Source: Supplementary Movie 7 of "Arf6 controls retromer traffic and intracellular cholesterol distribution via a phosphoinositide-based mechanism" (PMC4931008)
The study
The authors delete Arf6 in immortalised mouse embryonic fibroblasts (floxed Arf6, tamoxifen-inducible Cre) and study membrane traffic, the lipid PI4P and the distribution of cholesterol in the cells. One tool is phenylarsine oxide (PAO), an inhibitor of the kinases that make PI4P, dissolved in DMSO.

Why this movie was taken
It is the solvent control for the live-imaging PAO experiment. It shows an Arf6 knockout cell after 30 min in DMSO alone, without PAO. The cell was transfected with GFP-SNX6 about 48 h before imaging. SNX6 is a sorting nexin of the retromer machinery, which helps form tubular and vesicular carriers from endosome membranes. Single panel, spinning-disk confocal, 37 °C, 60x objective, 100 ms exposure. The display appears to be inverted grey, so GFP signal is dark on a light background. The printed clock runs from 0 to 119 s within this recording; it does not count time since DMSO was added. Scale bar 10 µm.

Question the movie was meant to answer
In an Arf6 knockout cell given only the solvent, what do GFP-SNX6 structures, including any tubules, look like and how do they behave over about 2 min?

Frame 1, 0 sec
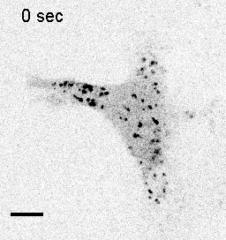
This fibroblast is sorting cargo on its endosomes, and GFP-SNX6 marks where that machinery sits on the membrane. From other work, SNX6 pairs with SNX1 or SNX2. Their BAR domains bind and bend endosomal membrane into narrow tubules, which pinch off as carriers taking receptors back toward the trans-Golgi network. SNX6 also binds dynactin, linking these carriers to dynein on microtubules, and PI4P at the Golgi is reported to weaken that link so that cargo can be released. That makes PI4P a plausible control point for tubule behaviour. This cell lacks Arf6 but has received only DMSO, so its PI4P kinases have not been blocked by PAO; it supplies the baseline for that comparison.

At this moment SNX6 is on many discrete endosomes over a weak cytosolic pool. The endosomes are spread through the cell body and its extensions and crowd into one process, where several touch or overlap too closely to resolve. Most are compact, but a few carry short tails, including one roughly 3 µm long structure in that process and a tapered one in the cell body. These are probably tubules, though a still cannot exclude adjacent endosomes or motion during exposure. Long tubular networks are not evident.

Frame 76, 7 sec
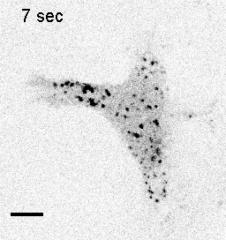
The SNX6-coated endosomes are remodelling within seconds, so the solvent-treated knockout cell still has dynamic endosomal membrane. In the crowded process, the tailed endosome shortens gradually, from about 3.4 to 2.3 µm by 6 to 7 s, with a thin tail visible until about 5 s. The tapered endosome in the cell body rounds up sooner, by about 2 s. Retraction of a tubule into its parent would explain both; no detached carrier is visible, though scission or tilting out of focus remains possible.

Another cell-body endosome receives a visitor. A small SNX6 spot near the concave margin runs nearly 4 µm in 3 s, at close to 2 µm/s when fastest, and stops beside it; from about 4 s a thin link joins them, spanning about 3 µm. Its arrival from elsewhere makes a small endosome or carrier docking likelier than a tubule growing out. The speed suits a microtubule motor, which is not seen. At the base of the process, neighbouring endosomes come together into one elongated profile by 6 s, showing contact but not proving fusion. The large clusters barely move, perhaps because they are tethered or crowded.

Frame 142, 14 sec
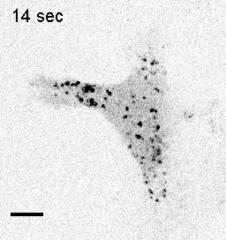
The SNX6 endosomes keep making and breaking contacts while most travel little, which fits local sorting and tethering more than sustained long-range transport. On the lower cell-body endosome, the link to its visitor breaks by about 8 s, and the small SNX6 spot stays distinct, roughly 3 µm away, until about 9 s before it is lost. A faint spot is seen on the same side again at about 12 s, with a short shoulder on the endosome but a gap between them. A docked carrier or small endosome that lets go and leaves focus explains this more simply than a tubule retracting, because the tip outlasts the link. Another endosome near the opposite margin stretches into a rod roughly 1.5 µm long from 12 s and keeps it.

The elongated profile at the base of the process separates into two endosomes at 8 to 9 s and closes up again by 12 s, which argues against full fusion. Two small cell-body endosomes, about 2.5 µm apart until 9 s, converge steadily and become one profile by 14 s; motor-driven movement is plausible, but fusion is unproven. The large clusters still barely move.

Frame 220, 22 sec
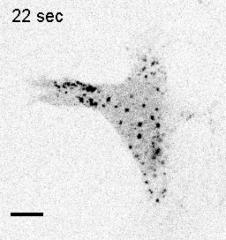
The SNX6 endosomes now show clearer displacement, with individual ones moving off while most stay put, which suggests intermittent engagement of motors. One small endosome in the cell body shifts only about 1 µm until 20 s, then runs about 2 µm toward the concave margin by 22 s. A run at a little over 1 µm/s after a pause fits microtubule transport better than free diffusion, though neither the motor nor the track is visible.

At the base of the process, a smaller endosome merges into the profile of its neighbour at 17 to 18 s. At 19 s a small SNX6 spot emerges on the far side and lies about 3 µm away, toward the cell body, by 20 s, then slows. This is a candidate for a detached carrier, but the smaller endosome may simply have passed its neighbour and carried on. A touching pair near the opposite margin also comes apart from about 18 s, ending nearly 3 µm apart, so that contact had not led to complete fusion. The lower cell-body endosome loses its short tail again and is compact by 20 to 22 s. No long tubules have formed.

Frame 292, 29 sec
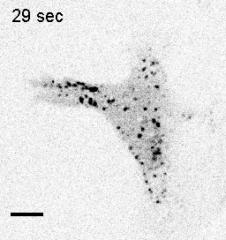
The SNX6 endosomes alternate short runs with pauses and repeatedly make and break contact, with exchange between neighbours possible but not shown. The one that had jumped toward the concave margin runs almost 2 µm further by 23 s, then stalls there, as expected if a motor briefly engages and releases or the endosome becomes tethered.

The small spot earlier considered a candidate carrier meets the next cell-body endosome by about 24 s. A second small spot in the gap travels the other way and touches the endosome at the base of the process by 28 s. Carriers docking would fit, but both could be small endosomes bumping into larger ones. The cell-body partner keeps a stubby side projection at 29 s.

Between 26 and 29 s, the upper of two central endosomes moves nearly 2 µm toward its neighbour and looks smaller, from membrane loss or a focus change. The pair that had separated near the opposite margin gradually closes to almost touching. The large clusters stay put, and long tubules remain absent.

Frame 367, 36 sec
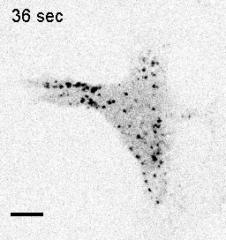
The SNX6 endosomes keep making short, directed runs and changing neighbours, which fits motor-driven encounters between sorting endosomes. One central endosome pauses until about 30 s, then travels roughly 3.5 to 4 µm toward the pair at the opposite margin by 32 to 33 s. That pair first closes into one profile and stretches into a rod; the newcomer joins it by 34 s. The group briefly looks like one clump but resolves into several spots by 36 s, so close contact again did not mean complete fusion.

At the base of the process, the small spot that had just docked stays against the endosome, and from about 32 s the two are resolved again side by side. Several seconds of contact without blending suggest tethering rather than fusion. The next cell-body endosome loses its stubby projection and is nearly compact by 32 s, from retraction or from taking in the spot that had met it. The upper central endosome fades by 32 s without its neighbour clearly growing, leaving focus drift, SNX6 release or fusion all possible.

In the process, the largest cluster gains a short spur toward the cell body at 35 to 36 s, perhaps a brief tubule or an adjacent endosome. Long tubules remain absent.

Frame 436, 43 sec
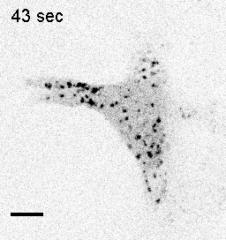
The SNX6 endosomes are drawing out short tubules, and one gives the clearest sign so far of a piece coming free. From about 39.5 s the larger central cell-body endosome grows a thin tail, and the whole profile is about 3.5 µm long at 41 s. The link then thins, and by 42 s a separate rod nearly 2 µm long lies close beside a compact parent. Tubule growth followed by scission fits this sequence, though a neck too thin to resolve could remain.

The largest cluster in the process probably has another tubule. Its spur toward the cell body lasts the whole interval, appears thinner and longer at about 38 to 42 s, and still reaches roughly 2.5 µm from the cluster's centre at 43 s. No carrier visibly leaves it, and a small adjacent endosome remains possible.

Elsewhere SNX6 endosomes keep pausing and then running. A small upper cell-body endosome stays put until about 42 s, then moves over 1 µm toward the concave margin. A faint one in the middle of the cell body runs about 3 µm toward that margin between 41 and 43 s, near 2 µm/s, and strengthens as it arrives, probably by entering focus. Two already there shift only about 1 µm, in different directions.

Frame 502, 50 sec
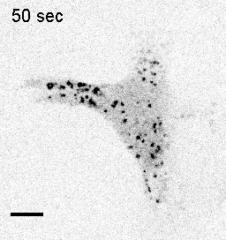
The cell's SNX6 endosomes keep forming short, transient projections, now including collapse of the likely tubule on the largest cluster in the process. Its spur is still present at 44 s but mostly gone by 46 s, and no carrier is seen leaving. Retraction fits best, though scission or tilting out of focus could look the same.

The rod beside the larger central endosome swings back against it at about 44.5 s, sits there as a side lobe until 47 s, then lies apart again as a distinct spot about 2 µm away and stays there. A piece that has already separated can therefore touch its probable parent and be released, so contact does not by itself mean refusion. A second thin, weak structure, stretched out from an endosome near the concave margin, drifts about 3 µm to the same central endosome and meets it by 48 s, like a small tubular carrier docking.

Motor-like steps continue: a small upper cell-body endosome moves another 1.5 µm toward the concave margin by 45 s, then stalls, while another at the base of the process stays put until 49 s and jumps nearly 2 µm into the cell body by 50 s. Beside it, two endosomes draw together into one elongated profile, without proving fusion.

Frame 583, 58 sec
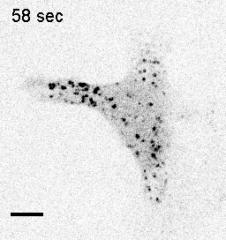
The SNX6 endosomes are still exchanging contact partners quickly, with little sign of durable fusion. The elongated profile at the base of the process separates into two endosomes by 52 s, and these lie roughly 2 µm apart at 58 s, so their earlier joining was contact or, at most, a reversible membrane link. The upper one then develops a short extension toward the process, possibly a tubule, though a small adjacent spot could produce the same shape.

Just inside the cell body, a small endosome closes a gap of about 2.5 µm to a larger one within 2 s, at a speed that suits motor transport. The two form an elongated, then mostly compact profile. A small lobe on the opposite side at 58 s could be new tubulation or the partner repositioning.

Two nearby endosomes fade, the one that had jumped at 49 to 50 s by 52 s and a brighter neighbour between 54 and 55 s; focus drift or SNX6 release could explain either. The large clusters hold position, and no long tubules appear.

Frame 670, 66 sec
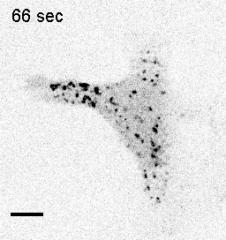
The SNX6 endosome at the base of the process is reshaping its membrane quickly, and probably grows another short tubule. Its extension toward the process gives way to an irregular, branched outline at 61 to 62 s. By 65 to 66 s a thin, curved tail points into the cell body, making the whole structure about 2.5 µm long. Membrane bending by SNX-BAR coats could do this, though an adjacent small endosome could contribute and no carrier visibly leaves.

Its lower neighbour keeps its strong signal until about 60 s, then runs about 2 µm into the cell body by 62 s and fades from 63 s. Another cell-body endosome stretches at 59 to 60 s into a beaded line roughly 3 µm long at 62 s, which then weakens to two small spots. A tubule breaking into carriers would look like this, but small endosomes lining up would too, and endosomes near the concave margin also fade, so focus drift is a serious alternative.

In the upper cell body, an endosome becomes compact and distinct at 59 s, elongates from 64 s, and has a separate companion by 66 s, from scission or a broken contact. The large clusters stay put; long tubules remain absent.

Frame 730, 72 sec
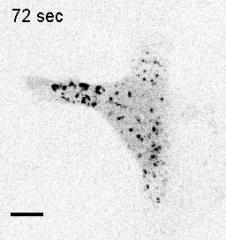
The SNX6 endosome at the base of the process now produces the clearest tubule so far, so the solvent-treated knockout cell can still draw out endosomal membrane. Its tail, about 2.5 µm at 66 s, thins and lengthens into the cell body by 68 s. By 70 s the parent is a compact spot with the thread lying beside it, and at 72 s the thread spans roughly 4 to 5 µm. This steady growth makes my earlier alternative of an adjacent small endosome less likely. SNX-BAR coating plus motor pulling would explain it. The thread now looks separate from its parent, suggesting scission, but a thin, weakly coated neck could still join them.

Nearer the concave margin, two small endosomes draw together by 68 s, stay paired and form one elongated profile at 72 s; fusion is unproven. The upper cell-body endosome fades at 68 s and returns as a strong oval at 72 s, so focus changes probably explain some disappearances. The large clusters stay put.

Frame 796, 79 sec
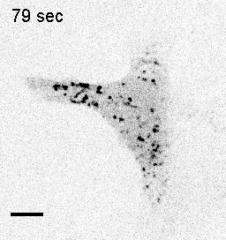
An SNX6-coated tubule now behaves as a carrier, travelling away from the endosome at the base of the process. Between 72 and 75 s the thread stays close to that endosome. Its near end then draws away and its far end advances in steps, and by 79 s the thread, still about 4 µm long, lies some 4 µm deeper in the cell body while the endosome has barely moved. This strengthens the case for scission, although the cut itself is unresolved and the track and motor are unseen. At about 77 s a bulge appears on the thread and keeps its place while the thread slides past, so it is probably a small endosome touching the thread. At 79 s a larger cell-body endosome starts to run straight toward that point and almost reaches it.

In the process, previously static clusters are reshaping: a rod appears by 76 s and lengthens by 79 s to span roughly 4 µm between two clusters. It is probably a tubule, or possibly aligned endosomes. SNX6 also becomes more linear along the lower margin.

The elongated profile near the concave margin resolves into two endosomes about 2 µm apart by 79 s, arguing against full fusion.

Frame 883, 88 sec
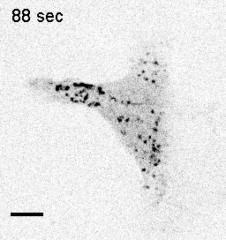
An SNX6 endosome crosses the travelling carrier at speed without stopping or visibly capturing it, which shows how brief a contact can be here. The running endosome overlaps the thread at 79.4 to 79.8 s, comes out on the other side by 80 s and reaches the pair near the concave margin at about 82 s, nearly 7 µm in 3 s. A speed above 2 µm/s points to a microtubule motor, though exchange of identity during the overlap cannot be excluded. It then touches the pair around 86 s without clearly fusing.

The carrier itself stalls. Its leading end advances another 1 to 2 µm by 82 s, then largely stops, its trailing end against the small endosome that it had slid past. A brief bend and small gap at 86 s are followed by realignment at 88 s. Tethering or motor release could cause the pause.

At the base of the process, the original endosome stays compact until 85 s, then thins into an irregular profile about 2 µm long, probably a new tubule. Within the process, the rod shortens from 82 s and leaves separate spots by 86 s, from scission, retraction or rearranging endosomes. Clusters along the upper margin form a continuous profile about 6 µm long that persists; alignment or fusion could produce it.

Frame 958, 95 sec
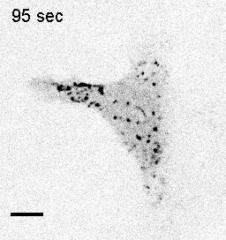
The long SNX6-coated thread now leaves the endosome it had stalled against, which supports it being an independent carrier. It stays in contact while bending toward the lower cell body from 90 to 93 s, then comes away by 94 s. At 95 s it is still about 4 µm long, with roughly 3 µm separating its trailing end from the endosome, which has hardly moved. A contact lasting many seconds followed by quick release would fit tethering overcome by motor pull. The curve probably follows a bent microtubule, though no track is visible.

The parent endosome at the base of the process becomes compact by about 92 s, and the weak spots beside it are lost. Its second, irregular tubule may have retracted or been shed.

Along the upper margin of the process, a thin SNX6 link bridges to the next cluster from about 92 s, giving one profile about 9 µm long. This could be a tubule or aligned endosomes. Near the concave margin, the grouped endosomes spread to about 4 µm apart, so close contact again did not produce lasting fusion.

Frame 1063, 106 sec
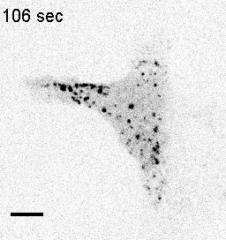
The detached SNX6 carrier reaches another endosome, so this is a candidate delivery, but the endosome keeps no extra SNX6. The thread straightens by 97 s and its leading end touches an endosome at the opposite margin until about 98.5 s. It then fades where it lies instead of sliding in, and is indistinct by 99 s. The endosome's signal is highest during the overlap and falls back to its earlier level by 101 s. Coat loss on docking would fit, but so would the thread leaving focus, and fusion is not shown.

Other endosomes keep reshaping. The lower cell-body endosome is linked at 102 to 103 s to a small spot nearly 4 µm away, and the link is mostly gone by 104 s; this could be a brief tubule with a bright tip or small endosomes in a line. A central endosome looks clearly larger and stronger from 102 s; fusion or SNX6 recruitment could cause this, as could focus. The endosome at the edge of the process moves about 2 µm into the cell body between 104 and 106 s, motor-like after a slow start.

In the process, the cluster nearest the cell body loosens from 102 s and carries short, thin projections by 106 s, probably tubules. The 9 µm upper-margin profile now resolves into spots, favouring aligned endosomes over one long tubule.

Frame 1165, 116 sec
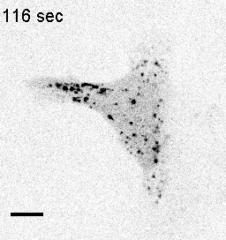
The cluster where the process meets the cell body extends, loses and regrows an SNX6-coated tubule, so one site can make tubules repeatedly. Its thin projection lengthens from about 109 s and reaches over 4 µm from the cluster's centre by 112 s. Near 112.5 s the outer 2 µm or so is gone within about half a second, leaving a stub, and the projection grows again to about 3.5 µm by 116 s. So quick a loss could be recoil of the tubule, shedding of its tip or tilting out of focus; no moving fragment is seen. Small, faint spots lie several micrometres ahead, but the one nearest the tip was already there before the collapse, so it is not evidence of a shed carrier.

The large central endosome elongates by 109 s, and a small spot lies just beyond its end at 113 to 114 s. The endosome then shifts nearly 2 µm that way, suggesting a motor-pulled bud, or simply a neighbour being met. The endosome at the base of the process moves about 1 µm by 108 s, slows, then creeps further along the concave margin, becoming tapered by 116 s.

The upper-margin spots close into a smooth rod about 5 µm long, reopening the possibility of a tubule there.

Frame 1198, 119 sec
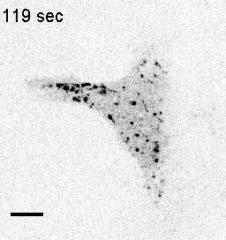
The solvent-treated Arf6 knockout cell is still making SNX6-coated tubules as the recording ends, so tubulation persists without PAO. A thin thread near the large central endosome is already faintly visible at 116 to 117 s, its near end close to a small, weak SNX6 spot. It then strengthens, draws away from that spot and is slightly bent and about 4 µm long by 119 s. Its end farther from the process advances by about 2.5 µm and its near end by over 1 µm, so the thread is both lengthening and moving. A tubule leaving the small spot would fit, as would an existing carrier sliding by and coming into focus.

The projection from the cluster facing the cell body lasts throughout and now reaches about 4 µm, supporting a renewed tubule. The tapered endosome on the concave margin keeps a tail that sharpens and lengthens slightly, probably another tubule. The upper-margin rod breaks into a shorter rod and spots from about 117 to 118 s, again favouring aligned endosomes, though scission could contribute.

Overall, most SNX6 structures in this cell remain compact, with a few tubules forming, retracting or travelling.

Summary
GFP-SNX6 marks sorting endosomes. From other work, SNX-BAR coats bend their membrane into tubules, and SNX6 links these to dynein through dynactin, a link that PI4P at the trans-Golgi network weakens [PMC5323044]. In this solvent-treated knockout cell, most SNX6 endosomes stay compact, crowding in one process and scattering through the cell body. From 0 to 58 s they pause, run up to about 4 µm and make contacts that usually come apart, while short extensions appear and collapse. At 40–42 s a central endosome extends a tail that separates as a short rod, a probable scission; the rod later touches it and leaves again. Between 66 and 72 s, the endosome at the base of the process draws out a 4–5 µm tubule. This moves away by 79 s, is crossed by a fast endosome, stalls against another around 82–93 s, then leaves it, which strongly suggests an independent carrier. The thread touches an endosome at the opposite margin at 97–98 s and fades; that endosome keeps no extra SNX6, so delivery is unproven. From about 106 s, the cluster facing the cell body grows a tubule that collapses near 112.5 s and regrows. Another thread is faint at 116 s and clear by 118–119 s. Motors probably drive the runs, but neither motors nor tracks are visible.

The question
The movie answers this clearly for one cell, at a descriptive level. SNX6 structures are mainly compact endosomes (0, 29 and 58 s), with a few thin tubules up to about 5 µm (88 and 119 s). Most endosomes move little, with intermittent runs, the fastest above 2 µm/s (79–82 s). Attached tubules form and retract within seconds or last up to about 10 s, one probable carrier is followed for about 25 s, and no extensive network develops. Scission, fusion and cargo delivery are only partly answered, because thin necks and focal changes are unresolved. This movie alone cannot show what Arf6 loss, DMSO or PAO changes; that needs wild-type, untreated and PAO-treated cells, quantified across many cells.

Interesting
First, the clearest tubules from the process and its base point toward the cell body. Polarised microtubules and dynein could orient them, but neither nucleus nor Golgi can be identified in this plane, so whether they head toward the Golgi is unknown. Confidence is moderate, with few examples; imaging microtubules and a Golgi marker together with SNX6 and acutely inhibiting dynein would test it.

Second, endosomes repeatedly touch and separate, as at 6–12 s, 44–48 s and 50–58 s, and one crosses the carrier without stopping at 79–80 s. Such contacts could reflect tethering, brief cargo exchange or chance crowding. Confidence is high that profiles separate, low that anything is exchanged. Photoactivating a membrane cargo in one endosome and watching its neighbour would distinguish these.

Third, thin threads at least 4 µm long are seen only from about 70 s. Tubulation might come in bursts or respond to illumination, but focus drift or chance could explain this. Confidence is low. Longer volumetric recordings at different light doses, counting tubules per endosome, would test it.

